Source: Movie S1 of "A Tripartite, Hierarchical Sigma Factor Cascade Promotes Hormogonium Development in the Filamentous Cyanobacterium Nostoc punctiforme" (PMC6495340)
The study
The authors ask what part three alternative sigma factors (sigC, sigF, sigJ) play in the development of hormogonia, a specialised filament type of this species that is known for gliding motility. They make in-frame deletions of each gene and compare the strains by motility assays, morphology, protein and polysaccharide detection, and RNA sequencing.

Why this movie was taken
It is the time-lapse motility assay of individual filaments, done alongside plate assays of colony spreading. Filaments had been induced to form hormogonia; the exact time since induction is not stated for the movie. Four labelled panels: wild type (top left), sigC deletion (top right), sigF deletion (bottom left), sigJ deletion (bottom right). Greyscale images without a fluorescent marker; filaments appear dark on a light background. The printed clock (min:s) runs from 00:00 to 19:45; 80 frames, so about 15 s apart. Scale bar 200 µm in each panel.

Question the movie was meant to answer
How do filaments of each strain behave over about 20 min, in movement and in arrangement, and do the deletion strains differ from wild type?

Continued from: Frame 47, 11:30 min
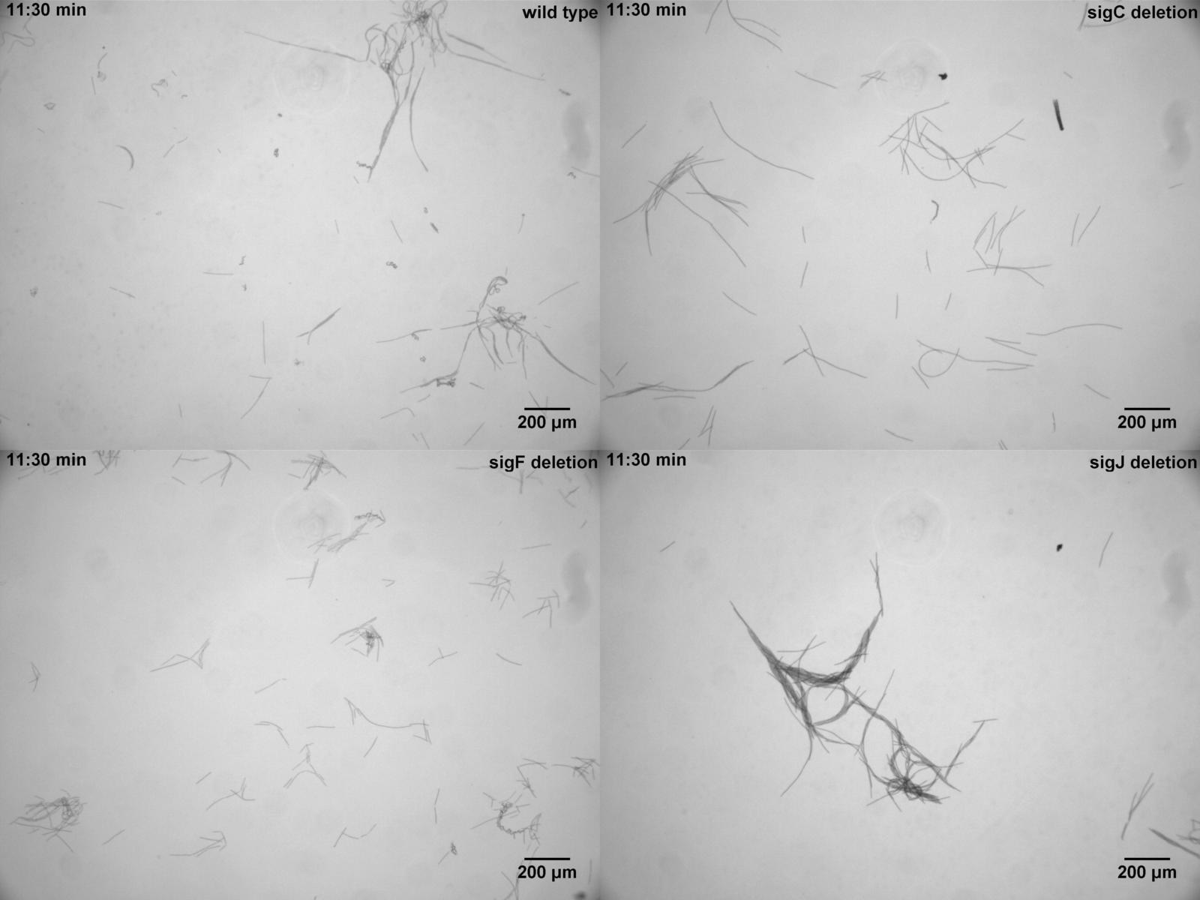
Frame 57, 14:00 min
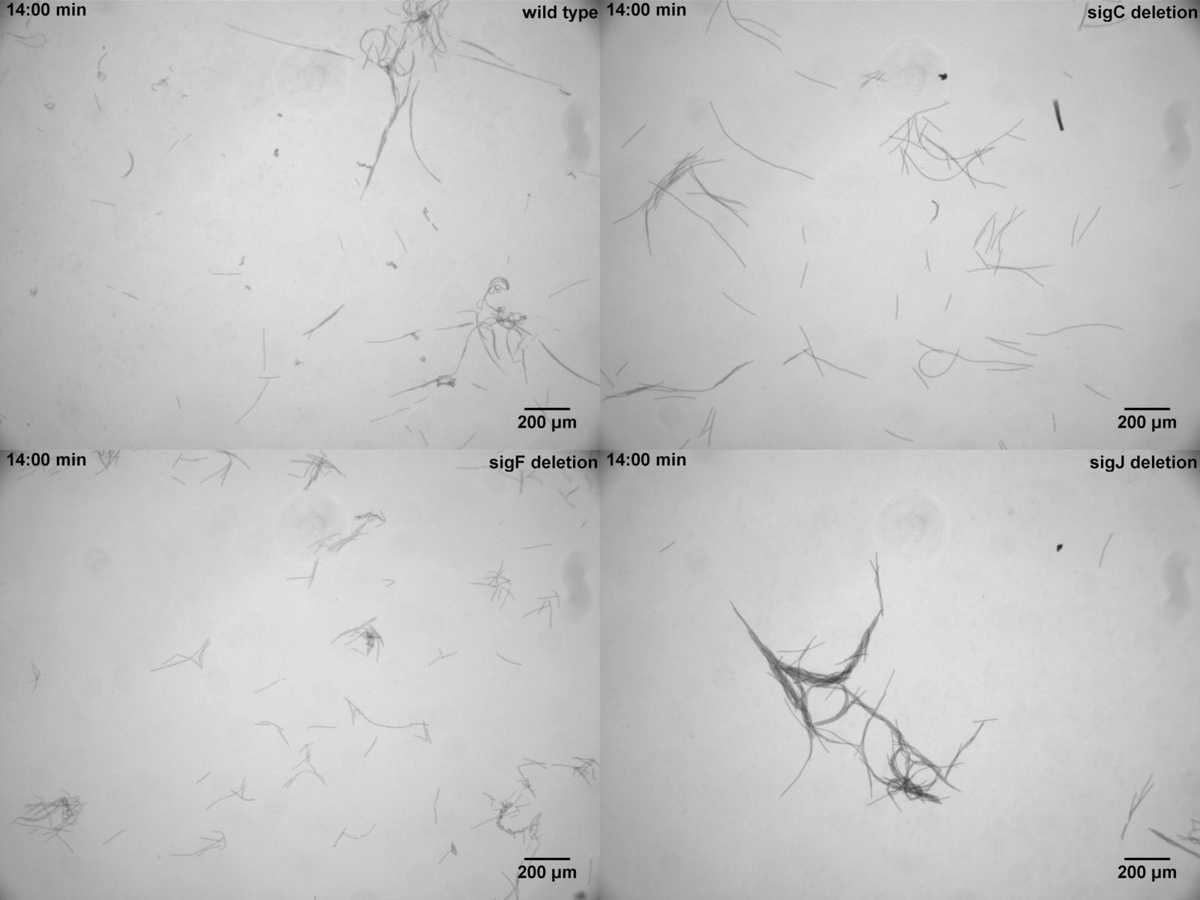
Wild-type hormogonia keep leaving the clusters along their radial arms. In the upper tangle, the long arms on both flanks slide roughly 80–95 µm outward, and their inner ends part from the core at about 12:30, leaving small gaps behind. The arms are therefore whole chains travelling in file. The tapered bundle advances about 90 µm and the strand beside it about 80 µm. Near the core, strands curl into rounder loops, probably where chains bend when their ends are held.

The lower tangle's right-hand arm also parts from the core, and its lower-left filament advances about 50 µm past the dark knot, which stays in place. The forked group closes further towards one spindle-like bundle, supporting alignment by gliding. The short filament that lay over a still piece instead slides off its far end and goes on, so contact need not end in adhesion. The curved lone filament covers another 50 µm or so, same end first, after 14 min without a visible reversal.

The three mutants again show no movement, so their loss of gliding now spans 14 min.

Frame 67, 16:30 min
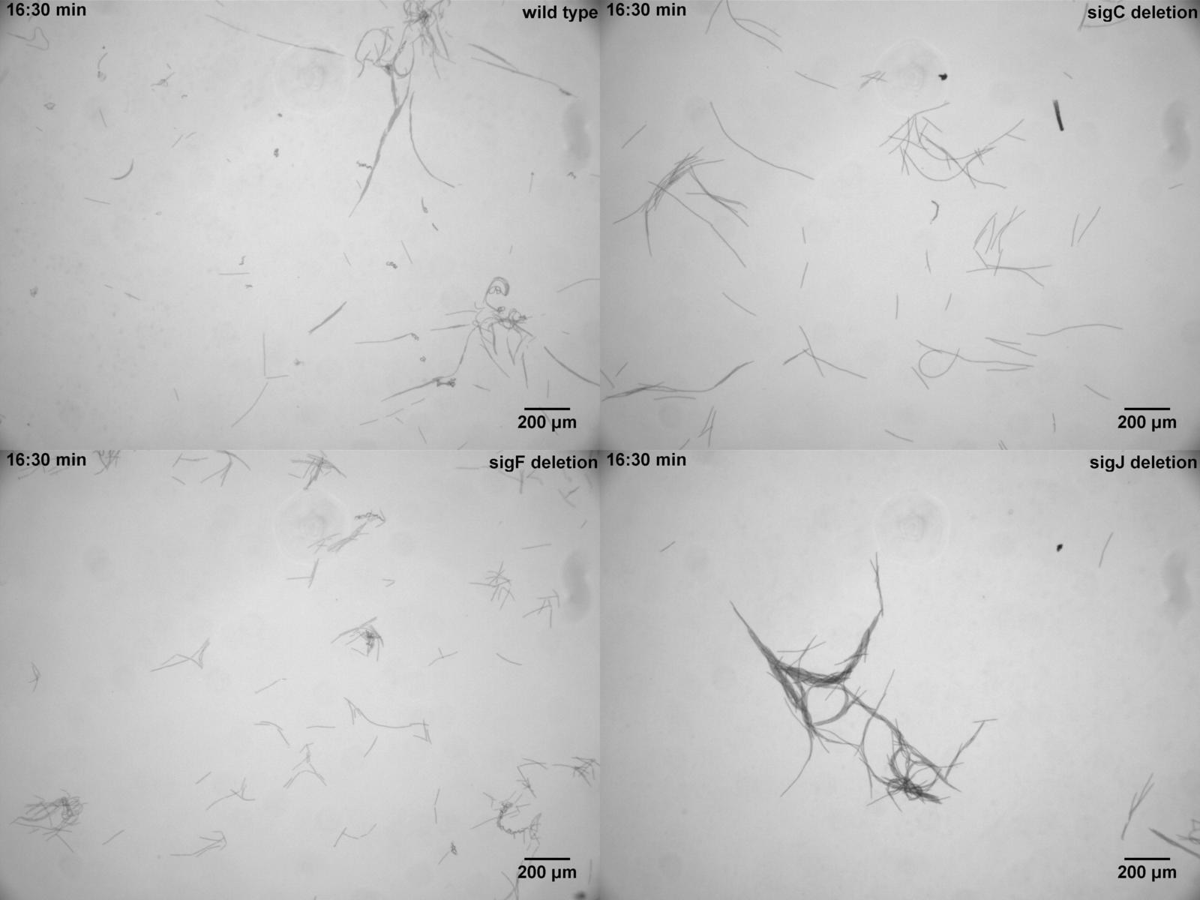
Wild-type hormogonia are still dispersing from their clusters as whole chains. In the upper tangle, the long left arm's gap from the core widens to clear ground, and the arm itself splits: its leading chain draws about 50 µm ahead of those behind. The inner end of the right arm also withdraws by roughly 65 µm. Chains in file therefore glide at their own speeds rather than being pulled as one strand. The tapered bundle's tip advances about 85 µm, faster than the strand beside it at about 60 µm. In the lower tangle, the right arm's inner end likewise moves away, while a rounded loop persists near the core.

The curved lone filament covers another 45–50 µm, same end first; at about 0.3 µm/s it is slower than the 0.4 µm/s of its first minutes. One straight filament glides across the path of another just ahead of its tip and passes on without turning, so near encounters need not produce alignment.

The sigC, sigF and sigJ filaments keep their positions, whether isolated or bundled. The strains' different arrangements therefore share one outcome, no detectable gliding, though possibly for different underlying reasons.

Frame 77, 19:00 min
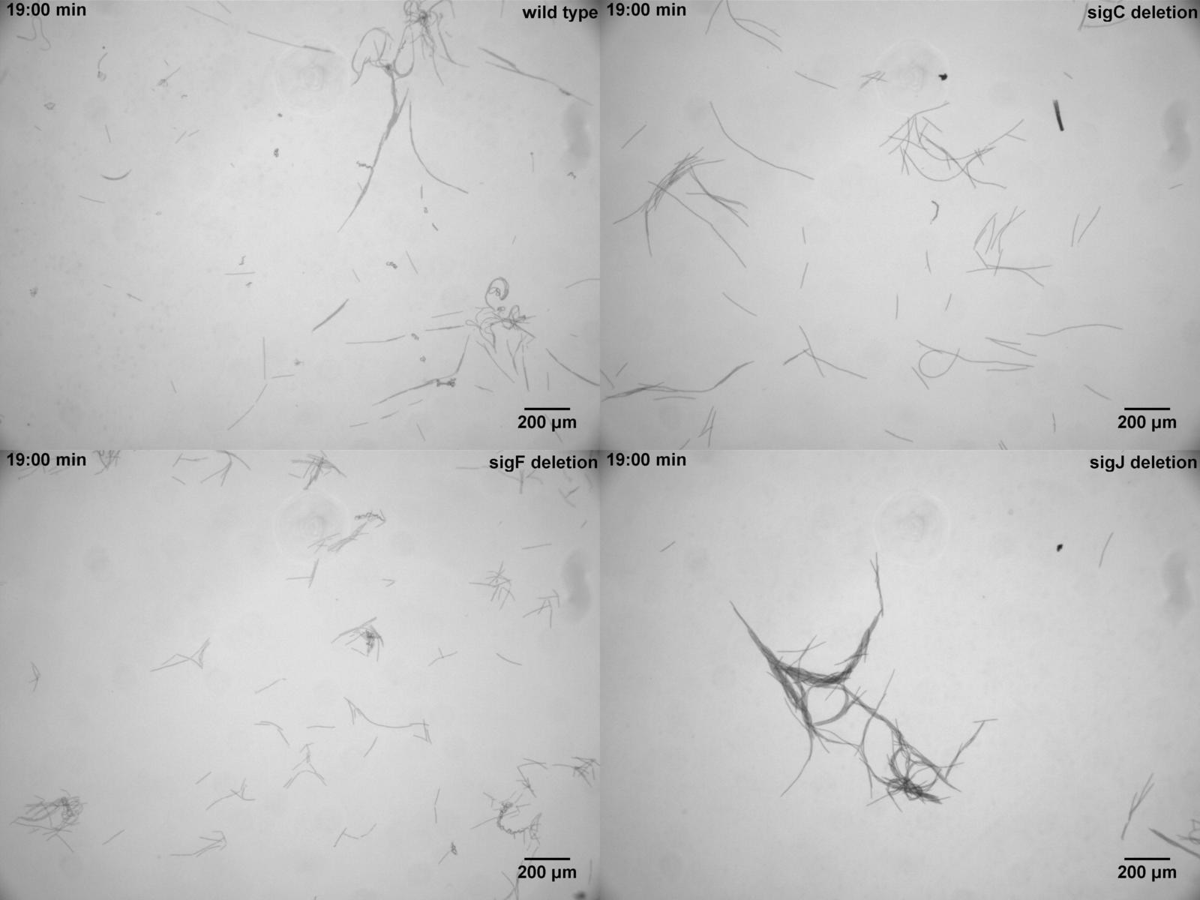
Wild-type hormogonia keep dispersing, and the gliding has not run down by 19 min. In the upper tangle, the tapered bundle's tip advances about 80 µm and the strand beside it about 65 µm. The detached right arm moves outward at both ends, as expected of travelling chains rather than one being stretched. A side loop near the core widens, probably because cells keep pushing or pulling against a held end; in other filamentous cyanobacteria, gliding filaments buckle when their front is blocked (PMC11178357). The lower tangle's left-hand filaments reach about 40 µm farther, while its rounded loop persists.

The curved lone filament covers another 45–50 µm with the same end first, so its cells still share one pulling direction. The spindle-like bundle appears to shift about 20 µm along its axis without splaying, which suggests its chains can move together. Two other chains that had been gliding in file, touching end to end, now part as the leader outruns the follower, so alignment is not permanent.

The sigC, sigF and sigJ filaments remain in place, so each mutant has shown no sustained gliding over 19 min. Whether the fault lies in pili, polysaccharide or earlier differentiation needs the molecular assays.

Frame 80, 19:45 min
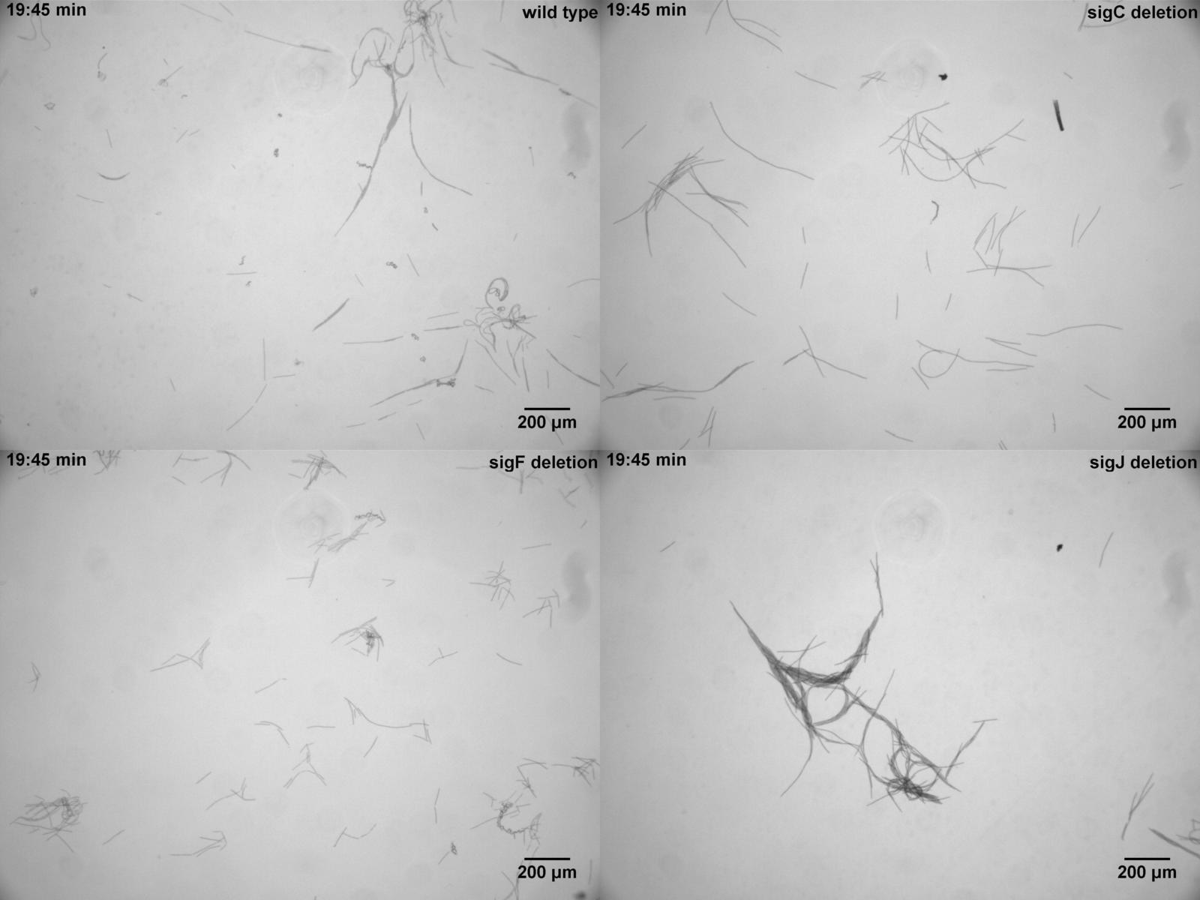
Wild-type hormogonia are still gliding when the movie ends, at about the pace they have held over the last few minutes. In 45 s the tapered bundle's tip advances roughly 25–30 µm and the strand beside it about 20 µm, while the detached right arm and the lower tangle's left-hand filaments also creep outward. The curved lone filament slips another 10 µm or so with the same end first, adding up to roughly 430 µm without a visible reversal. Its cells probably keep their pili pulling from the same side, although pilus placement cannot be seen here. Near it, a lone chain that had looked continuous since the start parts in the middle into two pieces gliding in line. It either broke there or was two chains end to end.

The sigC, sigF and sigJ filaments hold position to the end. Over nearly 20 min, wild-type filaments align, detach and disperse, whereas the mutants' different arrangements stay frozen. All three sigma factors therefore appear necessary for gliding under these conditions. The differences in filament length and bundling suggest that each factor may act at a different step, which the pilus, polysaccharide and RNA data must test.

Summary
*Nostoc punctiforme* hormogonia glide along their own axes. In other work, type IV pili extended from the leading cell poles pull the filament, probably by attaching to secreted polysaccharide (PMC12288463); neither is visible here.

Wild-type gliding showed by 00:30 and was unmistakable by 01:15, when most lone filaments had moved in different directions while kinked dark pieces stayed put, ruling out flow. The first chain left the lower tangle by 01:15 and others followed at about 06:00 and, from the upper tangle, 07:30. Traffic ran both ways: some short chains glided into the lower tangle while others left. At about 12:30 both long arms of the upper tangle parted from its core, and by 16:30 one arm had itself split into chains travelling in file. Gliding continued to 19:45, at roughly 0.1–0.6 µm/s depending on the chain.

The sigC filaments (often long), sigF tufts and sigJ bundles kept their positions throughout; tracked isolated filaments shifted less than 10 µm, mostly as slight drift. Entanglement therefore cannot explain the immobility.

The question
The movie answers clearly for behaviour in these fields, but not for mechanism. Wild-type filaments glide, align, detach and disperse; none of the three deletion strains shows detectable gliding over nearly 20 min. Comparing 00:00, 09:00 and 19:45 shows this best: both wild-type tangles spread into long arms while every mutant layout stays the same. The mutants' arrangements also differ: long loose filaments in sigC, short tufts in sigF, thick ropes in sigJ. With one field per strain and unknown time since induction, delayed motility remains possible. The movie cannot separate failed differentiation from missing pili or polysaccharide, nor show direct control by each factor.

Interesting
1. The curved wild-type filament completes slightly more than one circuit of a roughly 140 µm circle, passing the far side near 09:00 and its starting place at about 17:30. It slows from about 0.4 to 0.3 µm/s while its arc opens, so the path is a loose spiral. Its path is clear; intrinsic curvature, uneven pulling or trail-following are guesses. In *Lyngbya*, filaments on dry agar bend to one side as they glide (PMC12956854). Labelling polysaccharide and pili while tracking many filaments would separate these causes.

2. Rounded loops form or widen near both wild-type cores from about 11:30 onward while outer chains leave. Opposing pulls within a chain, or gliding against a held end, could bend it. I am fairly sure of the loops, less of the cause. Higher-magnification imaging, and cutting loops with a laser to watch recoil, would test this.

3. The sigJ filaments lie in ropes although nothing slides within them, whereas wild-type chains that meet may bundle, slide past or part again. Adhesion without traction, settling or earlier motility could explain the ropes; the stillness is certain, the origin unknown. Filming from induction, dispersing and replating filaments, and staining polysaccharide alongside a pilus-motor mutant would distinguish them.

